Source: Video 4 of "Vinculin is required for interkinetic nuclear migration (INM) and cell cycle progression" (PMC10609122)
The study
The neural tube wall is a pseudostratified epithelium whose stem cells span from the apical (ventricle) to the basal side, with nuclei that change position during the cell cycle (interkinetic nuclear migration). The authors lower vinculin, an actin-binding protein, with a short hairpin RNA (shVCL) and examine tissue structure, nuclear movement and the cell cycle.

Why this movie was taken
It belongs to a set comparing nuclear movement in control, blebbistatin-treated (myosin II inhibitor) and shVCL slices. This one is shVCL plus DMSO (the solvent control). Embryos were electroporated at stage HH12; after 8–10 h the neural tube was cut into 250 µm slices and cultured for confocal imaging with a 40× objective. Only transfected cells are labelled: membrane GFP (green) shows cell outlines, H2B-RFP (magenta) shows nuclei. The blue line is the track of one recorded cell. Single panel, apical left, basal right (labelled). One image every 5 min; printed clock (h:min) runs from 00:00 to 10:20. No scale bar visible in the frames seen.

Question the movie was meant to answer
How does the nucleus of a cell carrying shVCL move along the apical-basal axis over time, in direction, speed and steadiness?

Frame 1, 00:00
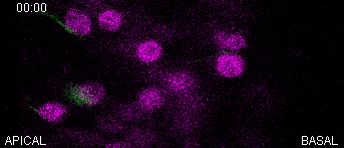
The neural tube wall is a single layer of elongated stem cells, each joined to its neighbours by apical junctions at the ventricle and reaching toward the basal surface. Because each nucleus fills most of its cell's width, the nuclei pack at different depths. In neuroepithelia generally, they move basally in G1, spend S phase away from the ventricle, return apically in G2 and divide there. Actomyosin and microtubule motors contribute to these movements, to differing degrees between tissues. Vinculin strengthens the link between adhesion complexes and actin, so lowering it could alter how force is generated or resisted as a nucleus travels. With only the DMSO solvent added, myosin II is not blocked here.

At the start, the labelled shVCL cells have H2B-RFP nuclei spread from near the ventricle to deep in the wall, as expected for unsynchronised cells. Their rounded, fairly even chromatin suggests interphase, with no clear mitotic plate or separating chromosomes. Membrane GFP traces slender apical processes from two of the ventricle-side nuclei, so these cells still extend toward the lumen, although their junctions cannot be assessed. A faint strand near the deepest nuclei is probably part of another process. Position alone cannot give cell-cycle phase or direction of travel, and no track has been drawn yet.

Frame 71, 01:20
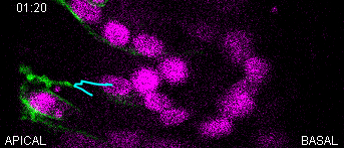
The tracked shVCL cell moves its nucleus both ways along the wall. The nucleus drifts toward the ventricle by roughly half a nuclear diameter in the first 25 minutes, hesitates, turns, and then travels basally past its starting depth. The basal leg is quickest between about 00:40 and 01:05 and slows by 01:20, where the nucleus lies against a neighbour.

It does not travel alone. A GFP-labelled cell body with only faint H2B-RFP overlaps it from the start, sits beside it during the apical drift and, after a brief loss of signal, keeps against its apical flank through most of the basal leg. Shared local flow or a push from this companion is therefore possible. Two mid-wall neighbours shift apically over roughly the same period, so whole-slice drift cannot explain the basal run, though it may add to the early apical step. Opposite traffic suggests nuclei exchange places in a crowded wall. Early G1 descent is another possibility, but no division is seen to support it.

Transport in both directions evidently persists with shVCL, but one reversal cannot show whether vinculin loss makes it less steady. Another cell's membrane GFP now outlines its body near the ventricle; its chromatin shows no clear mitotic plate.

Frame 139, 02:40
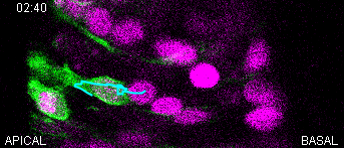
The tracked shVCL nucleus keeps travelling basally, but intermittently. It advances a little by 01:35, stalls for about 35 minutes with a small apical backstep and sideways jitter, and then resumes, ending just over one nuclear diameter deeper than at 01:20.

Its GFP-labelled companion comes apart from it and then returns. At 01:30 that body still lies against the tracked nucleus; by 01:50 it sits most of a nuclear length closer to the ventricle, leaving a narrow gap, and by 02:10–02:25 it has come back basally and presses close behind. It keeps its process toward the ventricle, so its nucleus is moving within an extended cell; its outline also sharpens as it enters focus, which may exaggerate the retreat. The tracked nucleus stalls while this contact is loose and restarts soon after it is restored, which fits a push from behind. Crowding ahead fits too: the brighter nucleus just basal to it leaves first, covering nearly two nuclear diameters and moving fastest between 01:45 and 02:10. Neither force is measured.

Several neighbours on this side also shift basally, so local tissue movement may contribute; nuclei across the GFP-labelled process drift apically, which argues against uniform slice drift. The ventricle-side nucleus stays apical without a clear mitotic plate.

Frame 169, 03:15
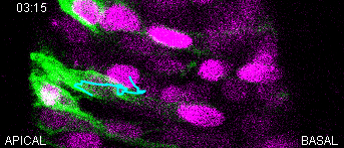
The tracked shVCL nucleus reverses again. It stops descending and backs toward the ventricle in small steps, about two-thirds of a nuclear diameter by 03:15, while sliding sideways around the GFP-outlined cell that had pressed in behind it. That neighbour barely moves, so two nuclei once lined up now lie partly side by side. This probably reflects crowding rather than a committed G2 return.

An untracked nucleus near the basal surface behaves differently. It tapers to a point on its apical side by 03:00, stretches into a spindle by 03:10 and rounds into an oval after covering nearly two nuclear lengths, mostly in the last 15 minutes. The leading taper suggests it is pulled or squeezed into a narrow process, as in G2 ascent in other neuroepithelia, though phase is unknown. Nuclei near it stay put or edge basally, so slice drift is not the cause. Fast apical transport therefore remains possible in a labelled cell.

The ventricle-side cell's basal process is now visible, probably through a focus shift, with no clear mitotic plate.

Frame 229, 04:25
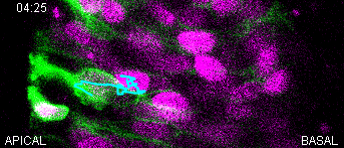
The tracked shVCL nucleus enters a dwell. It regains part of its last apical backstep by 03:35, then jitters within less than one nuclear diameter until 04:25, so that backstep was not the start of a sustained apical return. The GFP-outlined cell body behind it shortens toward the ventricle, opening a gap by 03:35, then extends basally and touches it again by 04:10. Because the tracked nucleus neither falls back into the gap nor is driven deeper on renewed contact, pressure from that neighbour alone poorly explains its position. Drag from other cells or weak, balanced motor forces are possible.

Other labelled nuclei still travel: one deeper nucleus stretches and moves about one nuclear length apically, mainly after 03:50, while another shifts basally and stalls against a neighbour. Transport is therefore not generally blocked.

The ventricle-side nucleus edges basally until about 04:00, then returns by roughly half a nuclear length to the apical surface by 04:20, narrowing and brightening as it arrives. A premitotic return would look like this, but the H2B-RFP signal is saturated and no plate is resolved. From about 04:20 a rounded dark space appears beside it and flattens the labelled cell; it probably holds an unlabelled cell, perhaps rounding for mitosis.

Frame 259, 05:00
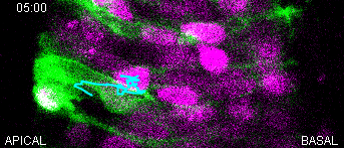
The tracked shVCL nucleus keeps dwelling: it wobbles within a fraction of its own length, with no net advance, while its GFP-outlined neighbour slides past. After 04:45 that cell's body moves basally by roughly two-thirds of a nuclear length, narrows as it goes and ends partly beside the tracked nucleus, still trailing a process toward the ventricle. Two nuclei under the same knockdown and solvent, in the same place, thus behave differently, pointing to each cell's own motor state or local drag rather than shared pressure. Contact again fails to drive the tracked nucleus deeper. A nucleus just basal to them also edges basally, so some local flow is possible.

At the ventricle, GFP-labelled cytoplasm replaces the rounded dark space by about 04:45, and the labelled cell's H2B-RFP fades, then returns as a compact, bright mass at the apical surface. Mid-wall nuclei also dim and reappear, so a focus shift probably contributes. The compact chromatin could mean approaching mitosis, but no plate or separation is resolved, and the basal process persists.

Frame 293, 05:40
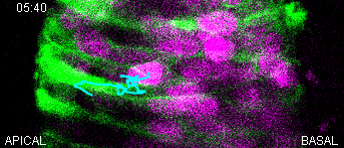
The tracked shVCL nucleus breaks its dwell with a short basal step of about half a nuclear length, almost all between 05:10 and 05:20, and then holds the new depth. Its GFP-outlined neighbour withdraws toward the ventricle, by roughly half a nuclear length by 05:25, so the tracked nucleus advances as that contact loosens. This weakens the idea of a push from behind and fits a burst of its own motor activity or release from local drag. Two other nuclei, one just basal and one deeper, also edge basally with different timing, so local rearrangement may contribute. The deeper one trails a widening wedge of GFP-labelled cytoplasm, consistent with its nucleus shifting within its own process.

At the ventricle, the compact H2B-RFP mass fades after 05:10 and is gone by 05:40, with no plate or separation seen. The labelled cells' outlines change abruptly there at 05:40, suggesting a focus shift, so the two apical GFP-bright areas cannot be called daughters.

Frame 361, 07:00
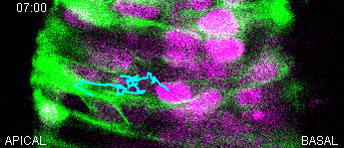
The tracked shVCL nucleus resumes its basal journey in another late burst. It creeps basally until 06:05, slips back slightly by 06:20, then gains about half a nuclear length between 06:30 and 07:00. It lengthens around 06:45 and regains its oval shape deeper in the wall, so it probably squeezed through a tight space, though a motor pull and pressure from behind would look alike. It also slides sideways and ends against the nucleus just basal to it, which had moved only slightly. A deeper nucleus drifts apically, arguing against uniform slice drift. After seven hours the net course is basal, built from pauses, backsteps and short bursts; without a control here, that cannot be assigned to vinculin loss.

At the ventricle, a labelled cell becomes compact by 06:45 and rounded by 07:00, with H2B-RFP and GFP overlapping and a thin GFP-labelled strand leading basally. This could be mitotic rounding with a retained basal process, but no plate is resolved and the focal plane may have shifted.

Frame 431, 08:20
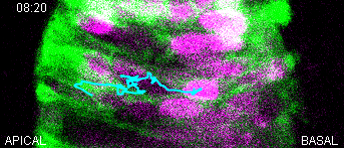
The tracked shVCL nucleus overtakes the neighbour that had been just basal to it, so the two exchange places along the wall. It advances basally by nearly one nuclear length by 07:40, slips back roughly a third of a length by 08:05, then regains its depth by 08:20. The neighbour moves apically by about four-fifths of its length, mostly after 07:25. Between 07:40 and 08:05 both retreat together, suggesting local flow or shared drag, but before and after that they move in opposite directions, so each cell probably also has its own motor activity. Passing side by side shows contact need not block movement; the earlier stalls may reflect waiting for space.

At the ventricle, the rounded cell's H2B-RFP-rich region is already elongated along the apical surface by 07:05, becomes dumbbell-shaped by 07:35, and appears as two patches at 07:40. The patch farther along the ventricle shrinks to a small, dense spot, brightens while edging basally until 08:00, and fades by 08:10; the other stays apical and dims. This could be division, but the elongated region stays broad and even-textured for half an hour, without a plate or separating chromosomes. Two overlapping nuclei passing through the focal plane would look the same.

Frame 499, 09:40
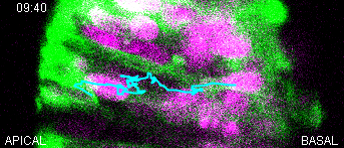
The tracked shVCL nucleus makes a sustained basal run after another wait. It slips slightly apically until 08:45, together with the neighbour it has just passed, which suggests shared drag or local flow. It then stretches along the apical-basal axis, most strongly at 09:10, travels about 1.3 resting nuclear lengths basally between 09:00 and 09:40, and shortens again deep in the wall. The deformation fits passage through a narrow part of its cell, perhaps along the GFP-labelled strand seen just basal to it at first. Pulling from ahead and squeezing from behind remain indistinguishable.

The passed neighbour recovers only a little basally, so uniform drift cannot explain the run, though some nearby shifting may add to it. The mode of movement is unchanged: waiting, then a burst, so knockdown still permits substantial basal transport.

Nearer the ventricle, H2B-RFP-rich nuclear signal strengthens around 09:25, where only faint signal lay before. This is probably a nucleus entering the focal plane; its link to the suspected division is unclear.

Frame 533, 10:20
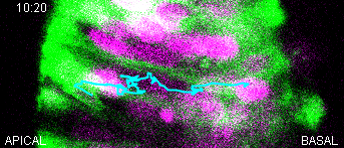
The tracked shVCL nucleus finishes its basal run and settles deep in the wall. It gains about a third of its length by 10:00, then holds its depth; its longer outline, overlapped by membrane GFP, gives way to a compact, rounder one by 10:20. Probably it has left the narrow stretch of its cell or run out of free space near the basal surface. Over the movie it moves basally by roughly four to five nuclear lengths, in bursts separated by long waits and reversals. In the zebrafish retina too, nuclei in G1 and S phase move irregularly, switching between apical and basal steps over a slow basal drift (PMC7538155), so irregular travel alone does not point to vinculin loss.

Small, dense H2B-RFP bodies alongside the mid-wall nuclei shift apically; one covers over a nuclear length between 09:45 and 10:10, if it is the same body throughout. They could be pyknotic fragments, although death is not seen. Just outside the basal edge, a GFP-labelled body enlarges by 10:10, perhaps a cell or cell fragment beyond the wall entering focus. The nucleus near the ventricle dims and returns without net travel.

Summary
The neural tube wall is one layer of elongated cells, so each nucleus must travel within a narrow cell among crowded neighbours. The tracked shVCL cell shows a jerky, mainly basal journey. Its nucleus steps apically by about half a diameter in 25 minutes, turns, and moves basally, with a stall, until about 02:40. It then backs up by 03:15 and dwells until about 05:10. Short bursts resume the descent at 05:10–05:20 and 06:30–07:00. By 08:20 it has passed a neighbour that moved apically, and from 09:00 to 09:40 it stretches and runs about 1.3 nuclear lengths. It is deep and rounder by 10:20.

Nearby labelled nuclei move both ways, so whole-slice drift cannot explain the journey; the apical surface itself shifts basally by only about half a nuclear length after 01:20. A GFP-labelled companion travels beside the tracked nucleus at first, and an early restart follows its return, but later contacts do not drive the nucleus deeper. Motor activity, neighbour pressure and local drag could all contribute. Ventricle-side cells became compact around 04:20 and rounded by 07:00, but division was never resolved, so the tracked cell's cycle phase is unknown.

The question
The movie answers partly. In this shVCL cell the nucleus moves net basally by roughly four to five nuclear lengths in 10 h 20 min, averaging just under half a length per hour. Speed is uneven: dwelling is nearly motionless (03:35–05:10), while the 09:00–09:40 run reaches about 2 lengths per hour. Steadiness is low; the track shows an early turn, a backtrack (03:15), a tangled dwell (05:00), smaller slips (08:20) and a final straighter run (10:20). Sampled every 30 minutes, net travel is about two-thirds of total travel.

The study's companion movies give one cell each for comparison. A control nucleus also lingers apically for about two hours, then moves basally almost without reversal, covering about five nuclear lengths in 8 h with net travel about nine-tenths of total. A blebbistatin-treated nucleus goes back and forth in mid-wall with almost no net travel. So the shVCL nucleus travels nearly as far as the control but backtracks more, and does not stall as with myosin II inhibition. Three cells, with unknown cycle phases and knockdown levels, cannot assign that difference to vinculin; many tracks are needed. Absolute speed is unavailable without a scale, and no apical return was captured for this cell.

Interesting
1. Nuclei deform while moving: an untracked one stretches to about twice its length during an apical dash by 03:15, and the tracked one during its basal run around 09:10. They may be squeezing through narrow cell processes. The stretching is clear, its cause uncertain. A companion movie of the same slice follows that untracked nucleus: it waits in mid-wall for about five hours before reaching the ventricle, so a fast, stretched apical dash need not be the final premitotic return. Lamin A/C manipulation, with all membranes labelled and nuclear shape and speed measured in 3D, would test the squeezing idea.

2. The tracked nucleus and its neighbour exchange depths between 07:00 and 08:20, so waits may partly reflect lack of space. I am confident of the passing, less so of the cause; in zebrafish retina, tracking found no direct push between neighbouring nuclei (PMC7538155). Dense nuclear labelling, or laser ablation of a blocking cell, could show whether freed space triggers a burst.

3. GFP above background covers about 1% of the field at 00:00 and about 65% by 08:20, and H2B-RFP roughly triples, suggesting that expression from the introduced DNA was still building and knockdown may have deepened during recording. GFP also rises in another plane of this slice but stays nearly flat in the control slice. Confidence is moderate: focus and signal saturation contribute, and GFP does not report vinculin. If so, early and late parts of the track are not equally depleted, and shVCL and control slices may not have been equally far along. Vinculin immunostaining at matched times and later-starting recordings would test it.

